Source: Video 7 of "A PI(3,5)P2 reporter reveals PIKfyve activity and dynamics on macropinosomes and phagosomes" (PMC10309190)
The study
The authors develop a fluorescent reporter for the signalling lipid PI(3,5)P2, made from the Dictyostelium protein SnxA, and use it in living Dictyostelium amoebae and mammalian cells to study the lipid and PIKfyve, the kinase that makes it from PI(3)P.

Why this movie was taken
To image the enzyme and its product together in one living Dictyostelium cell taking up yeast. Green is PIKfyve-GFP; magenta is 2xPX-RFP, a tandem copy of the SnxA PX domain that binds PI(3,5)P2; blue is yeast labelled with Alexa405. An asterisk marks the engulfed yeast. Left panel: 2xPX-RFP with yeast; middle: PIKfyve-GFP with yeast; right: merge. The printed label says ΔPIKfyve (PIKfyve knockout) cells, but the caption says wild type, so the background strain is unsure. Spinning-disc microscopy, one image every 10 s; the printed clock runs from -60 s to 330 s (zero is probably engulfment, but this is not stated for this movie). Scale bar 2 µm.

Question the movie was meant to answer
Where and when does each of the two markers appear in the cell during and after uptake of the yeast, and how do their timings compare?

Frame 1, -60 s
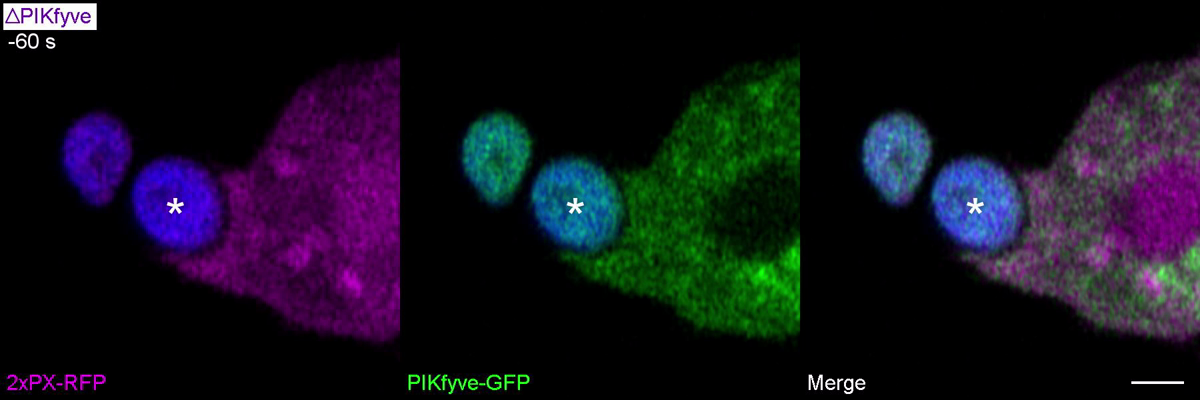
A Dictyostelium amoeba is starting to take hold of a yeast, its front edge pressed into a shallow cup against the marked particle, while a second yeast lies beyond reach. Normally, actin-driven protrusions extend around such prey and seal it into a phagosome. From other work, the new phagosome soon gains PI(3)P, which recruits PIKfyve through its FYVE domain; PIKfyve then phosphorylates PI(3)P to PI(3,5)P2, a lipid needed for maturation and digestion. The experiment asks when the enzyme reaches this membrane and how soon its product follows.

For now neither marker is enriched at the contact site, so the cup shows no sign of PI(3,5)P2 or of PIKfyve recruitment. Most of both proteins is spread through the cytoplasm. 2xPX-RFP also marks a few small bodies, probably endocytic compartments already carrying PI(3,5)P2, and PIKfyve-GFP forms patches, one beside a 2xPX-RFP spot but not clearly overlapping it. The round region that excludes PIKfyve-GFP yet contains 2xPX-RFP is probably the nucleus, which the small probe can enter and the very large kinase cannot. Signal inside the yeast in the PIKfyve-GFP panel is their own dye or autofluorescence, since the untouched yeast has it too.

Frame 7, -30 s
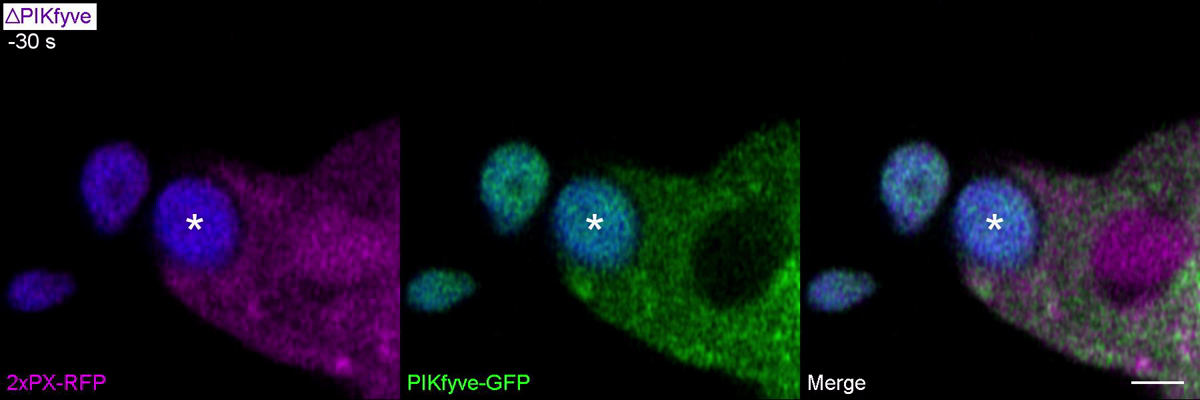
The amoeba is deepening its phagocytic cup. Cytoplasm now extends along both flanks of the marked yeast, with the lower lip the fuller and the upper one thinner, while the outward-facing side of the yeast still looks uncovered. Actin polymerisation at the rim probably drives this advance, though actin is not labelled here.

The cup membrane still gathers neither PIKfyve-GFP nor 2xPX-RFP. This fits a membrane that remains plasma-membrane-like and has yet to acquire the PI(3)P that would recruit the kinase. A faint PIKfyve-GFP patch in the lower lip does not trace the cup, so it is not evidence of recruitment. Two 2xPX-RFP bodies were briefly visible behind the cup at -40 s and then gone; they are probably mobile endosomes crossing the focal plane, with no sign of delivery to the cup.

The rounded compartment filled with 2xPX-RFP but not PIKfyve-GFP is now fully in view, which strengthens its identification as the nucleus.

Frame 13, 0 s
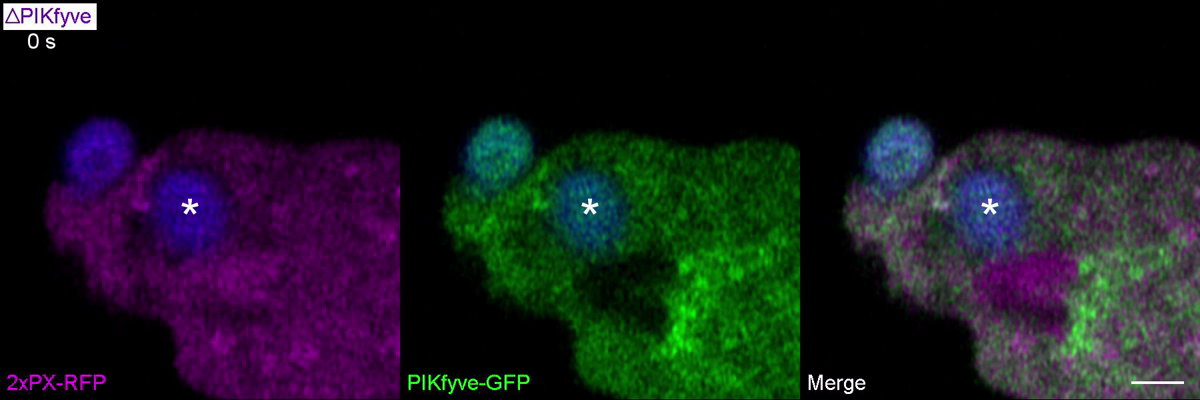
The amoeba has completed, or very nearly completed, engulfment. By -10 s cytoplasm had pushed past the outward face of the marked yeast, and the yeast is now surrounded by cytoplasm in this plane, while a fresh lobe presses against the second yeast. This fits clock zero marking engulfment, but it does not prove that the phagosome has sealed: the yeast's own label has dimmed by about a third since -60 s, so the plane now probably cuts it off-centre, where the cup would look closed sooner.

The new phagosome still has no continuous rim of PIKfyve-GFP or 2xPX-RFP, so any closure precedes detectable recruitment of the enzyme or accumulation of its product. A compact PIKfyve-GFP body sat beside the yeast at -20 s without matching 2xPX-RFP, and a smaller one appeared there at -10 s. Now a small body carrying both markers lies between the two yeasts. These are probably endosomes, though delivery to the phagosome is not shown.

The nucleus has moved up to the phagosome and become misshapen, probably carried and squeezed by cytoplasmic flow. PIKfyve-GFP remains clustered behind it, perhaps on perinuclear endosomes.

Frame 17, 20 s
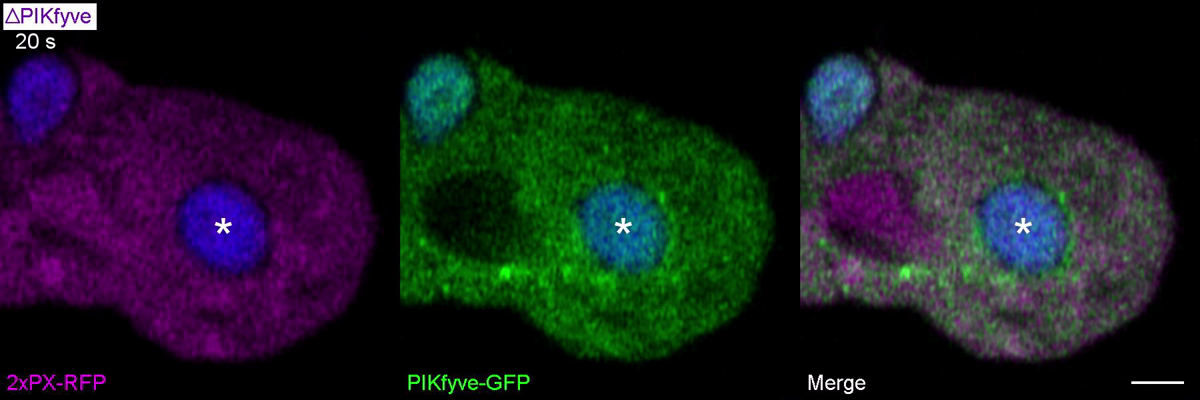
The amoeba has taken the marked yeast deep inside. By 20 s the phagosome lies well away from the cell surface, past the nucleus and in a broad rounded lobe, which strengthens the case that it has sealed. Most of this rearrangement falls in the last 10 s step, probably through bulk cytoplasmic flow and cell reshaping, perhaps with a focal shift.

PIKfyve may now be starting to arrive. At 10 s the PIKfyve-GFP cluster behind the nucleus reached the phagosome's side; at 20 s small puncta and short, faint arcs lie along its border, though not as a continuous rim. They could be kinase binding newly made PI(3)P, or PIKfyve-bearing endosomes docked or merely passing.

2xPX-RFP still forms no rim, so detectable PI(3,5)P2 has not accumulated there. The probe is working: at 10 s it outlined ring-shaped vesicles near the nucleus, with little PIKfyve-GFP enrichment. The second yeast remains held at the surface.

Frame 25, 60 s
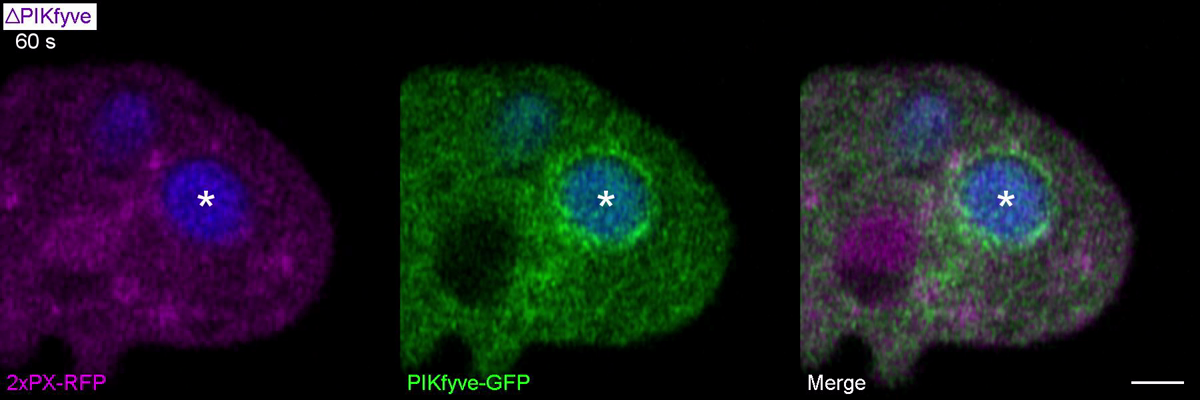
The new phagosome is now gathering PIKfyve over its surface, before any continuous build-up of PI(3,5)P2. PIKfyve-GFP is patchy but already lines most of the border at 30 s, is brightest on the nucleus-facing side at 40 s, and forms a nearly complete ring by 50-60 s. The arcs at 20 s were therefore probably the start of recruitment. The likely cause is FYVE-domain binding to newly made PI(3)P, which in other work forms a uniform ring on Dictyostelium phagosomes within 60 s of engulfment (PMC13143211), although that lipid is not labelled here. Bright PIKfyve-GFP puncta touch the border at 50 s and are gone by 60 s; they could be endosomes fusing with the phagosome or simply leaving the plane.

2xPX-RFP still forms no rim. Small 2xPX-RFP bodies, however, touch the border on the side toward the nucleus and second yeast at 50-60 s, and ring-shaped vesicles lie elsewhere at 40-50 s. In other work PI(3,5)P2-positive vesicles, some of them macropinosomes, cluster at phagosomes just before the membrane gains the probe (PMC13143211); docking is probable here, fusion is not seen.

The second yeast, now dimmer, is surrounded by cytoplasm in this plane without a clear rim of either marker. It may have been engulfed, but a focal shift could contribute.

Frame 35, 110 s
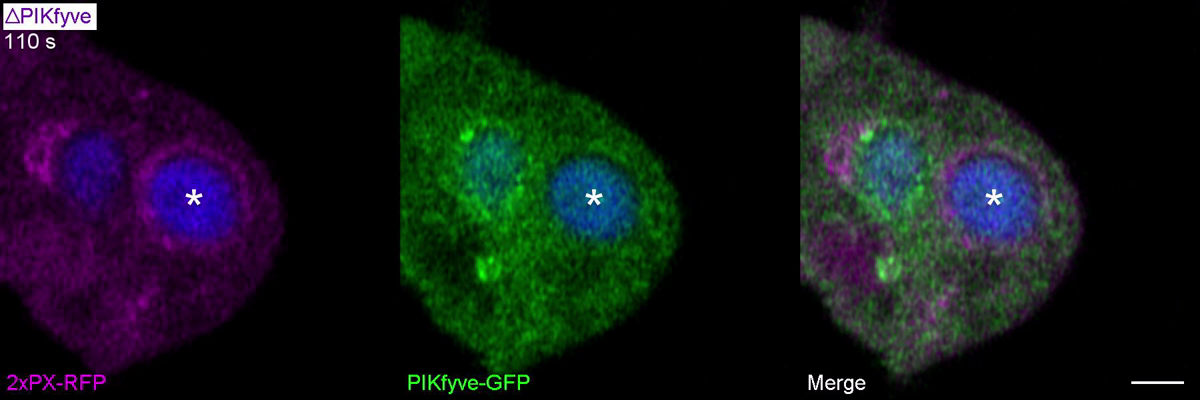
The phagosome now passes from carrying the kinase to carrying its product. PIKfyve-GFP is still a bright, punctate ring at 70 s, much as it was at 40-60 s, when a faint 2xPX-RFP rim appears. By 80 s that rim is clear while the kinase begins to fade; the kinase is at about half strength by 90 s, is left as a faint arc at 100 s and shows no clear ring by 110 s, while 2xPX-RFP persists. At half-maximum the product rises about 45 s after the kinase, and the two share the membrane for roughly 30 s. In other work PIKfyve becomes active about 1 min after recruitment, then dissociates (PMC13143211). PI(3)P stays on such phagosomes for at least 50 min (PMC13143211), so the kinase probably does not leave for lack of PI(3)P; another control on its binding is more likely. Bleaching is not a sufficient explanation, since PIKfyve-GFP stays bright elsewhere.

Bright 2xPX-RFP bodies press on the phagosome at 80 s and one sits on its outward rim at 90 s. Vesicles may therefore bring some product ready-made, alongside synthesis in place, though no merger is resolved.

The second yeast seems to be starting the same sequence later: PIKfyve-GFP gathers in patches along its border from about 90 s, without a 2xPX-RFP rim, supporting its engulfment. Ring-shaped 2xPX-RFP vesicles lie beside it at 110 s, but fusion is not shown. A PIKfyve-rich ring-shaped body near the nucleus carries little 2xPX-RFP, so the enzyme and detectable product can also be separate on other endosomes.

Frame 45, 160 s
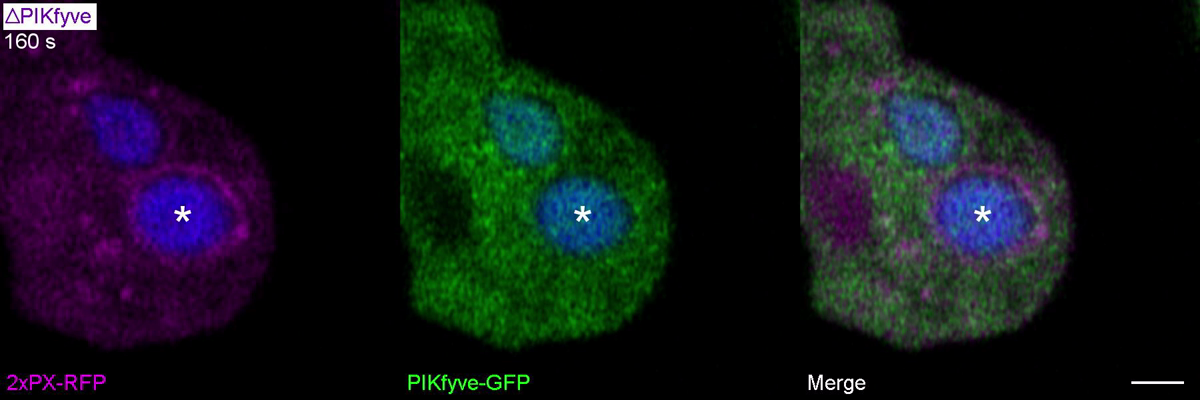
The marked phagosome stays in its product-bearing stage: 2xPX-RFP persists around it from 120 to 160 s while PIKfyve-GFP shows no rim. PI(3,5)P2 therefore outlasts detectable kinase by about 50 s so far. Probably the lipid is turned over slowly, or a little PIKfyve, hidden by the cytoplasmic signal, keeps making it.

By 160 s the rim stands off the yeast on its outward side, with a brighter 2xPX-RFP spot there. The phagosome may be gaining membrane or fluid by fusing with PI(3,5)P2-positive vesicles, which other work supports (PMC13143211), but a vesicle pressed against it would look similar. Small 2xPX-RFP bodies, one ring-shaped near the phagosome at 150 s, come and go without a visible merger.

The second yeast keeps PIKfyve-GFP patches and a thin arc along its border until about 140 s, and they weaken by 150-160 s, so its kinase phase lasts about 50 s. It gains no clear 2xPX-RFP rim, so the idea that it is repeating the sequence remains unproven. Its changing outline probably reflects a stiff yeast turning or shifting through the focal plane.

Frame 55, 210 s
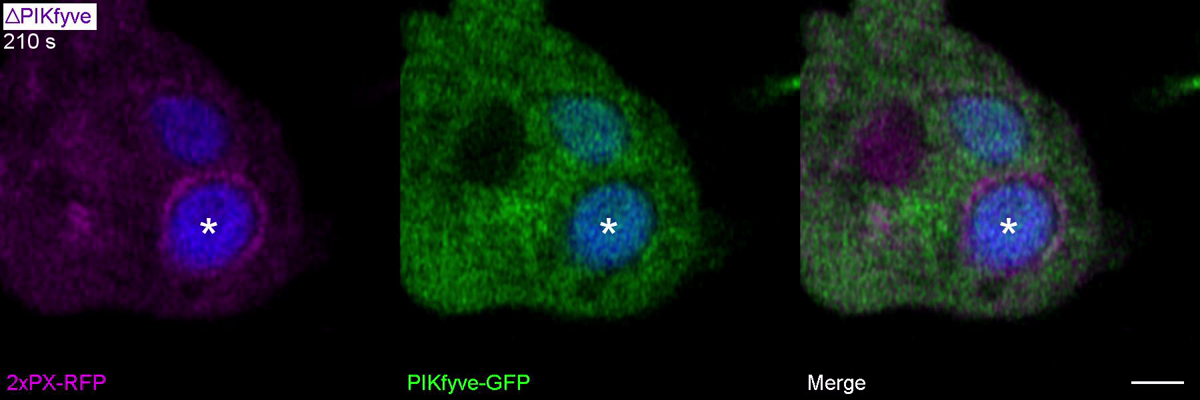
The marked phagosome goes on accumulating product. Its 2xPX-RFP rim persists to 210 s and, relative to the cytoplasm, grows by about half between 150 and 200 s, while PIKfyve-GFP forms no rim. Detectable PI(3,5)P2 has now outlasted detectable kinase by about 100 s. Growth after the kinase has gone suggests that a little undetected PIKfyve still works there or that vesicles deliver more of the lipid, rather than slow turnover alone, though slightly sharper focus may contribute.

The outward bulge seen at 160 s is gone by 170 s, and the rim is rounder, with a narrow unlabelled gap around the yeast. That gap is probably phagosome lumen. The bright spot may have merged into the membrane, but it could equally have left the plane. Another small 2xPX-RFP spot touches the rim facing the second yeast at 190-200 s and is not distinct by 210 s; it is a candidate for vesicle fusion, not proof of it.

The second yeast shows a thin PIKfyve-GFP arc and a trace of 2xPX-RFP along parts of its border at 170 s only. By 180-210 s it has no clear rim of either marker, but its label is also less sharp, so a weak rim could be missed. The lobe around both yeasts broadens and the nucleus comes back into view nearby, probably through cell crawling and cytoplasmic flow.

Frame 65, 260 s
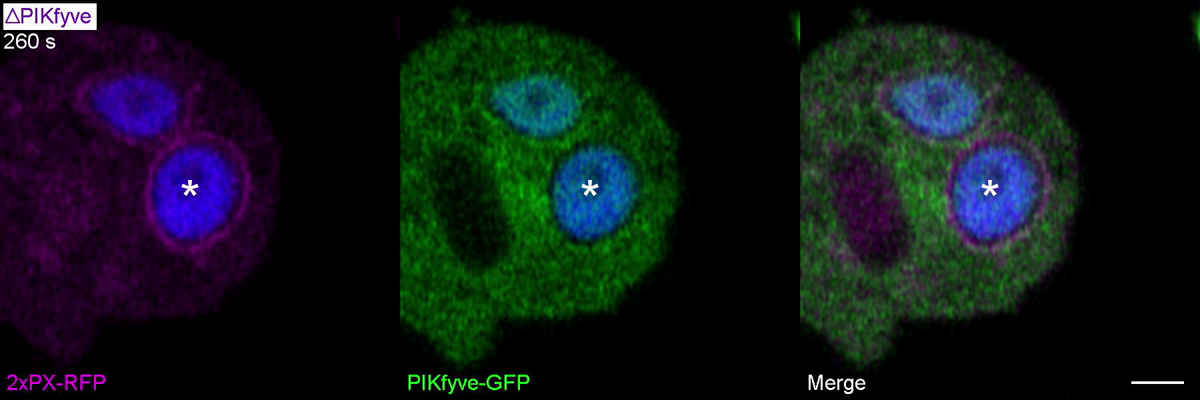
The second yeast's phagosome is now visibly in the product-bearing stage. A faint 2xPX-RFP rim shows along parts of its border from about 220-230 s and surrounds most of it by 260 s, standing off its narrow end. Both yeasts snap into sharper focus at 220 s, so the rim's onset may be earlier than it looks; its strengthening to 260 s, with focus then steady, is probably real accumulation. This strengthens the case that it was engulfed and is following the same kinase-then-product order, since its PIKfyve-GFP patches had weakened after about 140 s. Whether its lag is truly longer than the marked yeast's cannot be told, because of the earlier poor focus.

The marked phagosome keeps a nearly continuous 2xPX-RFP rim without PIKfyve-GFP, so detectable product has outlasted detectable kinase by about 150 s. The thin inner side at 210 s filled in by 220 s and was probably a focal effect, and the rim's extra brightness from then on is probably partly so. Small 2xPX-RFP spots on the rim come and go, with no fusion resolved.

The amoeba pushes out and withdraws short bulges near the phagosome while its nucleus elongates, probably under cytoplasmic flow.

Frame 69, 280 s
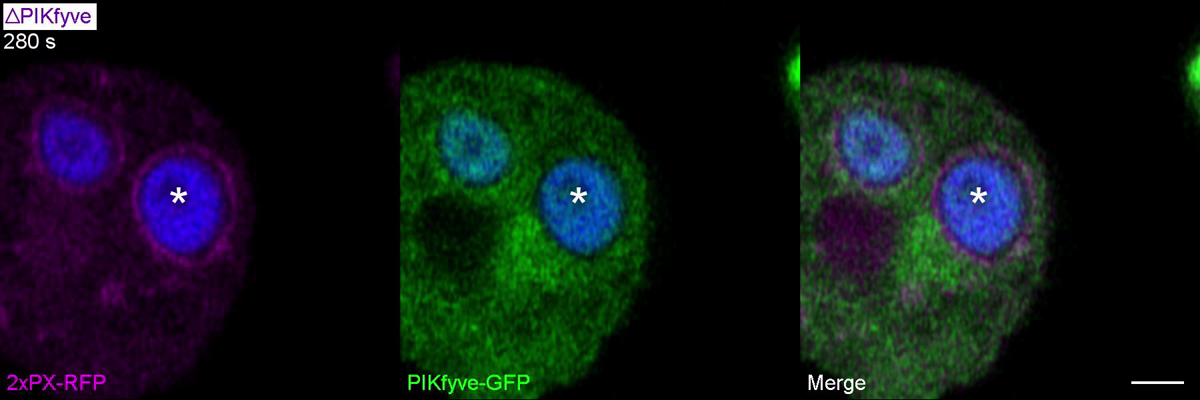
Both phagosomes are now in the product-bearing stage. The second yeast's 2xPX-RFP rim, partly faint at 260 s, forms a nearly complete ring at 270 s and is still there at 280 s, when the two phagosomes have moved apart. The rim is therefore its own membrane, not signal from its neighbour, which strengthens the case that it was engulfed and carries PI(3,5)P2. The membrane stands off the yeast, probably across fluid-filled lumen; the yeast's rounder outline probably reflects its turning in the focal plane.

The marked phagosome keeps its 2xPX-RFP rim with no PIKfyve-GFP ring, extending the product's persistence beyond detectable kinase to about 170 s. A small 2xPX-RFP spot sits at its outward edge, without a visible merger.

The diffuse PIKfyve-GFP patch between the nucleus and the marked phagosome, present since about 230 s, becomes denser at 270-280 s. It does not follow the phagosome membrane, so it is probably kinase on clustered perinuclear endosomes, like the Rab5-rich pool known beside the nucleus (PMC13143211), rather than renewed recruitment. The nucleus rounds up again, perhaps as cytoplasmic squeezing eases.

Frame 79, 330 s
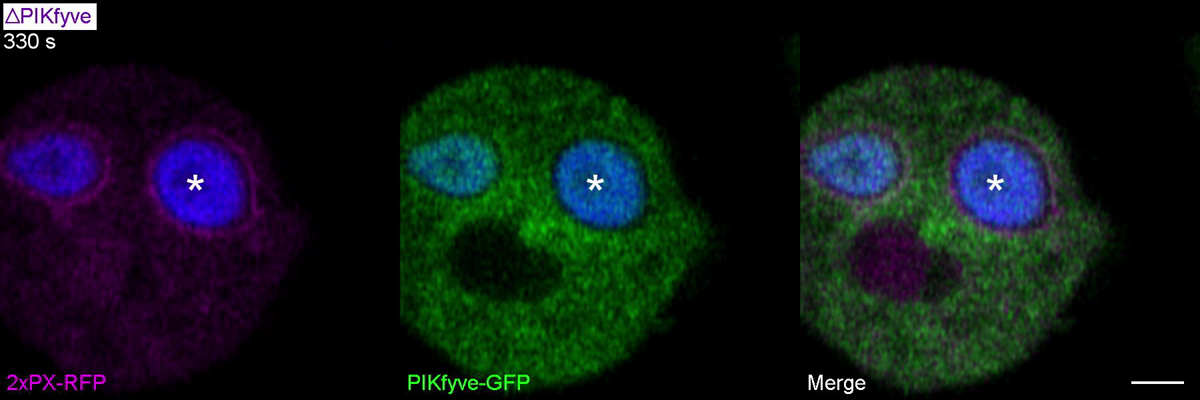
The marked phagosome is still in its product-bearing stage when the movie ends. 2xPX-RFP follows its membrane to 330 s, standing slightly off the yeast on the outward side, and no PIKfyve-GFP ring returns, so detectable PI(3,5)P2 has outlasted detectable kinase by about 220 s. The kinase pulse is therefore brief and the product long-lived, through slow turnover, low-level synthesis or delivery by vesicles. The second phagosome also keeps its 2xPX-RFP rim without PIKfyve-GFP. A small 2xPX-RFP body lies near the marked phagosome at 320 s, and faint signal adjoins the second at 330 s, but neither is seen to fuse.

PIKfyve-GFP remains clustered between nucleus and marked phagosome, probably on endosomes. At one edge of the nucleus, a patch excluding both markers is visible at 300-310 s and again at 330 s. It lies within the smooth outline that excludes PIKfyve-GFP and similar patches appeared at the nuclear edge in earlier frames, so it is probably a nucleolus: in Dictyostelium these are dense patches held against the inner nuclear envelope (PMC6406644). A vacuole pressed on the nucleus is less likely but not excluded.

The amoeba extends small protrusions from 300 s, and one beside the marked phagosome broadens into a cone, probably driven by actin or cytoplasmic pressure.

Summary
A Dictyostelium amoeba engulfs a yeast and changes the lipid identity of the new phagosome within about 80 s. In the known pathway, PI(3)P recruits PIKfyve, which converts it to PI(3,5)P2, a lipid needed for maturation. PI(3)P is not labelled here.

From -60 s to about 0 s the cup advances around the marked yeast, and its membrane gathers neither marker. By 20 s the yeast lies deep in the cell, with PIKfyve-GFP puncta and short arcs at its border. PIKfyve-GFP lines most of the border at 30 s, forms a nearly complete ring by 50-60 s and stays strong to 70 s. It falls to about half by 90 s, and no clear ring remains by 110 s. 2xPX-RFP bodies touch the phagosome at 50-60 s and again at 80 s; its rim first appears faintly at 70 s, is clear by 80 s, grows further by 200 s and still outlines the phagosome at 330 s.

A second yeast is apparently engulfed too. PIKfyve-GFP patches border it from about 90 to 140 s, a faint 2xPX-RFP rim is evident from about 220-230 s, when focus sharpens, and a nearly complete ring forms by 270 s.

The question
The movie answers clearly for the marked phagosome: both markers appear on its membrane after apparent engulfment, PIKfyve first. The cup lacks both (-60 to 0 s). PIKfyve-GFP is recruited from about 20 s, holds at 40-70 s and is gone by about 110 s, so at half-maximum it stays about 70 s. 2xPX-RFP appears at 70-80 s, about 45 s after the kinase by half-maximum, overlaps with it for roughly 30 s, and persists to 330 s. Other work places PIKfyve on Dictyostelium phagosomes at 30-120 s and the PI(3,5)P2 reporter SnxA at about 120 s (PMC13143211), so the order agrees and this phagosome is early for the product. Both markers also label small bodies elsewhere, often separately.

The answer is partial for generality and mechanism. The second phagosome shows the same order less clearly, sealing is inferred from one plane that was off-centre on the yeast near 0 s, and weak rims may be hidden by cytoplasmic signal. In a companion movie, knockout cells without PIKfyve show no PI(3,5)P2 reporter on membranes and many swollen vacuoles. This cell has labelled vesicles and few such vacuoles, so active PIKfyve is present, but the uncertain strain leaves open whether any is native and unlabelled.

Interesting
1. PI(3,5)P2 outlasts detectable PIKfyve by about 220 s, and its rim appears to grow after the kinase has gone. Residual or native kinase, vesicle delivery or slow turnover could explain this. The kinase probably does not leave for lack of substrate, because PI(3)P remains on such phagosomes for at least 50 min (PMC13143211). The persistence is well supported; the growth is less certain because focus changes, and the cause is open. An acute PIKfyve block at 120 s, validated in Dictyostelium and in a confirmed knockout background, followed by 2xPX-RFP decay, would separate these.

2. The second phagosome's clear 2xPX-RFP rim trails its first kinase patches by over 100 s, against about 45 s for the marked one. Phagosomes in one cell may mature at different rates, perhaps through competition for PIKfyve or its substrate. Confidence is low, because the delayed rim becomes visible just as focus sharpens at 220 s and traces were seen at 170 s. Fast volumetric imaging of many cells taking up two yeasts, with a PI(3)P probe, would test this.

3. 2xPX-RFP bodies touch the marked phagosome just before and as its rim appears, while a PIKfyve-rich ring near the nucleus carries little 2xPX-RFP. In other work dye-loaded, PI(3,5)P2-positive macropinosomes dock and fuse with phagosomes in a PIKfyve-dependent way (PMC13143211). Contact here is well supported; fusion is not resolved. How much product is delivered rather than made in place is unknown. Fast 3D imaging that measures the rim's rise at each docking, with and without an acute PIKfyve block once the kinase ring is complete, would test this.

